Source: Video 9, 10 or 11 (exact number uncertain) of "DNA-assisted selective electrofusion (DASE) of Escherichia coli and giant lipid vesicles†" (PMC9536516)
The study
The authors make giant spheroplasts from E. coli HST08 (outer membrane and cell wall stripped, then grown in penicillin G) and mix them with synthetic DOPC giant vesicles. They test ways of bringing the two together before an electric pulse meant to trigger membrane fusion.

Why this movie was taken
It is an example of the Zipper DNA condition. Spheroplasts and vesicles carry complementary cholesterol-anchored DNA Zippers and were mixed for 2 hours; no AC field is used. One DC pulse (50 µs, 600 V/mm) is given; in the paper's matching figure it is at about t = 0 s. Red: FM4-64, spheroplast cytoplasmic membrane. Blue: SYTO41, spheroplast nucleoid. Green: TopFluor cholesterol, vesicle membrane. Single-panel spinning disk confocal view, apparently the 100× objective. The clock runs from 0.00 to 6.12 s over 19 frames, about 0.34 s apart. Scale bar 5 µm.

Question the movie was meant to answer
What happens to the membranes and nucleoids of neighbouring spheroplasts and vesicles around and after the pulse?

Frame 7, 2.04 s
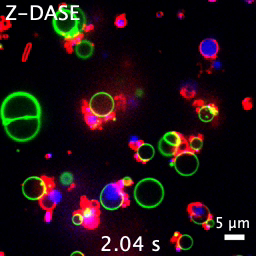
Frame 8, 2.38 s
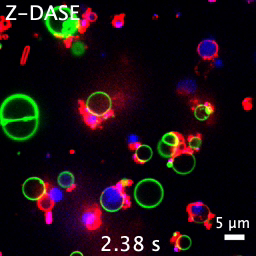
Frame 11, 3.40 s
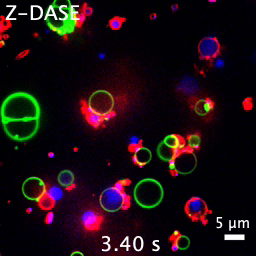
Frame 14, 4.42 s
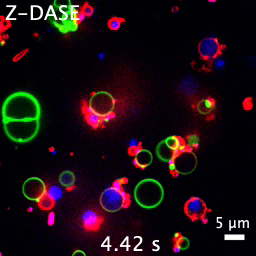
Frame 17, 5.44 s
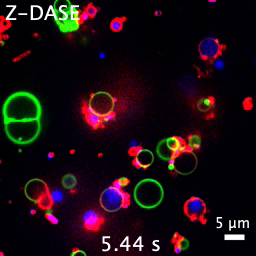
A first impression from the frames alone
Expelled nucleoids stay compact and almost stationary for seconds, as if tethered. Seen: the lower-left body shifts well under its own width over about 4 s, the one beside the large spheroplast holds its position, and the isolated dot barely moves from frame 9 to 19, while small fragments elsewhere wander. Established expectation: a free micrometre-sized coil should diffuse roughly a micrometre or more in that time. Inference: the DNA may still be tied to the envelope by a loop left in the pore or by membrane-bound proteins, or it may stick to the glass. A tether would limit how completely a nucleoid can be delivered into a vesicle. The notes treat compaction but not this immobility.

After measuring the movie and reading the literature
Expelled bacterial DNA is not generally stuck
In this one movie, both DNA bodies that can be shown to have been pushed out of wall-less E. coli by an electric pulse shifted by about 1 and 1.7 micrometres within 3.4 seconds (one sat still for the first 2 seconds), so a tether holding them in place is neither shown nor needed.

The tests that would prove a tether (flow, DNase, beads of equal size, height) cannot be run on this movie. The ones that can be run mostly go against a common, persistent immobility.

The pulse comes between frames 6 and 7. Five blue bodies were tracked afterwards. Two are shown to be expelled: at lower left blue passes from core to neighbouring body in one frame, and at mid-field blue appears beside a red cell as the pulse arrives. Neither stayed still for the whole record. The lower-left one was nearly still for 2 s (P = 0.01), then moved about 1.2 um as its neighbouring vesicle jumped, while its own core hardly moved. The mid one moved 1.7 um. Over 3.4 s both match free diffusion under my assumed sizes and viscosity.

Three bodies were confined throughout, but none is shown to have been expelled. The isolated dot is already there, blurred, before the pulse and shifts about 1.75 um while coming into focus. The bottom body gained no blue at the pulse. The one beside the large spheroplast appears in frame 7 from an unproven source. It is truly unusual: only 8 of 55 or 7 of 35 red objects are as still. That counts against calling its stillness ordinary, though its late window alone gives P = 0.20. Between it and the spheroplast I found no excess blue at the gap minimum; an excess nearer the edge coincides with red debris and cannot be read.

"Compact" also needs narrowing: the mid body and another large one lose most of their signal, by dispersal or defocus.

In two other movies with a trackable body, one drifts with the field and one moves then slows. No movie (0 of 5) shows lasting immobility.

The authors show this very movie in Fig. 5 with expelled bodies unmarked; Figs 1, 6, 8, S3, S4 and S5 address fusion or delivery, and I found no discussion of expelled bodies' motion. The nearest opened work, PMC12618494, already shows E. coli chromosomes detaching from lysed cells as blobs, and PMC11873781 shows released DNA sticking to walls.

What is seen: mixed mobility over seconds in one field. What is untested: why some bodies are slow. A tether for one or two bodies remains possible (about 10%), but the observation offered for it does not hold as a general statement.

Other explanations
1. DNA tether for at least one body, about 10%. FOR: early stillness of the lower-left body; the beside-large body stays close to the large spheroplast. AGAINST: the lower-left body moves about 1.2 um while its core moves 0.3 um or less (relative lag-3 MSD 0.48, net 1.05 um), which argues against a tight tether. A bridge test on the beside-large body finds no excess blue at the gap minimum (33, against 31 from adding the two outward tails). Nearer the spheroplast edge there is an excess (58-72 against about 21-32), at the red debris, which I cannot separate from colour bleed or membrane-bound dye. One strand of DNA would be undetectable; a slack tether is not excluded.
2. Sticking to glass or debris as the common cause, about 12%. FOR: released DNA is known to adsorb to chamber walls; the dot is confined with no envelope in view. AGAINST: the mid body and the late lower-left body move; BSA is in the medium; no height data.
3. Other, including focus and saturation effects, about 8%. FOR: saturation and the focus change at frame 7. AGAINST: lower-left transfer of blue from core to body.

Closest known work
PMC12618494 (opened at passages), nearest: E. coli chromosomes gently lysed out in microchambers rapidly detach from the cell interior and form expanded blob-like structures in about 10 minutes. Same: an intact E. coli chromosome outside its cell as a blob. Differs: lysis buffer, confinement, minutes, no test of seconds-scale motion after an electric pulse.
PMC11873781 (opened at passages): B. subtilis spheroplast lysis on chip; with osmotic lysis some DNA expands only minimally, and dense DNA adsorbs to walls. Differs: species, no pulse.
PMC12009437 (abstract only): membrane-proximal nucleoid and transertion in live E. coli. Pelletier 2012 (PMC3479577) was not available.
LEFT AS NEW: only that pulse-expelled E. coli DNA bodies can be followed for seconds in this setting; no new mechanism.

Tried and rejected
My first version said surrounding shells and vesicles are often as still as the bodies and put contact at 65%. The object-wide comparison weakened that: the median red or green object after the pulse is more mobile than the stillest bodies (green n = 23, median 0.33). Before the pulse, 24 of 55 to 37 of 82 red objects were at or below 0.06, but that record is only 6 frames. I also treated the bottom body as comparable to expelled ones; its blue does not rise at the pulse. Gaussian fits of the lower-left body failed (the blue is partly saturated). The red cell track at (247,121) is unusable. s010 threshold counts merged with background. All diffusion P values use assumed radii and 1.1 mPa s, 10 steps or fewer, and are uncorrected for about ten comparisons. Host motion comes from phase correlation of changing shapes, so it is approximate. The object-wide linker accepts steps up to 8 px and may misjoin neighbours, which inflates its MSDs.

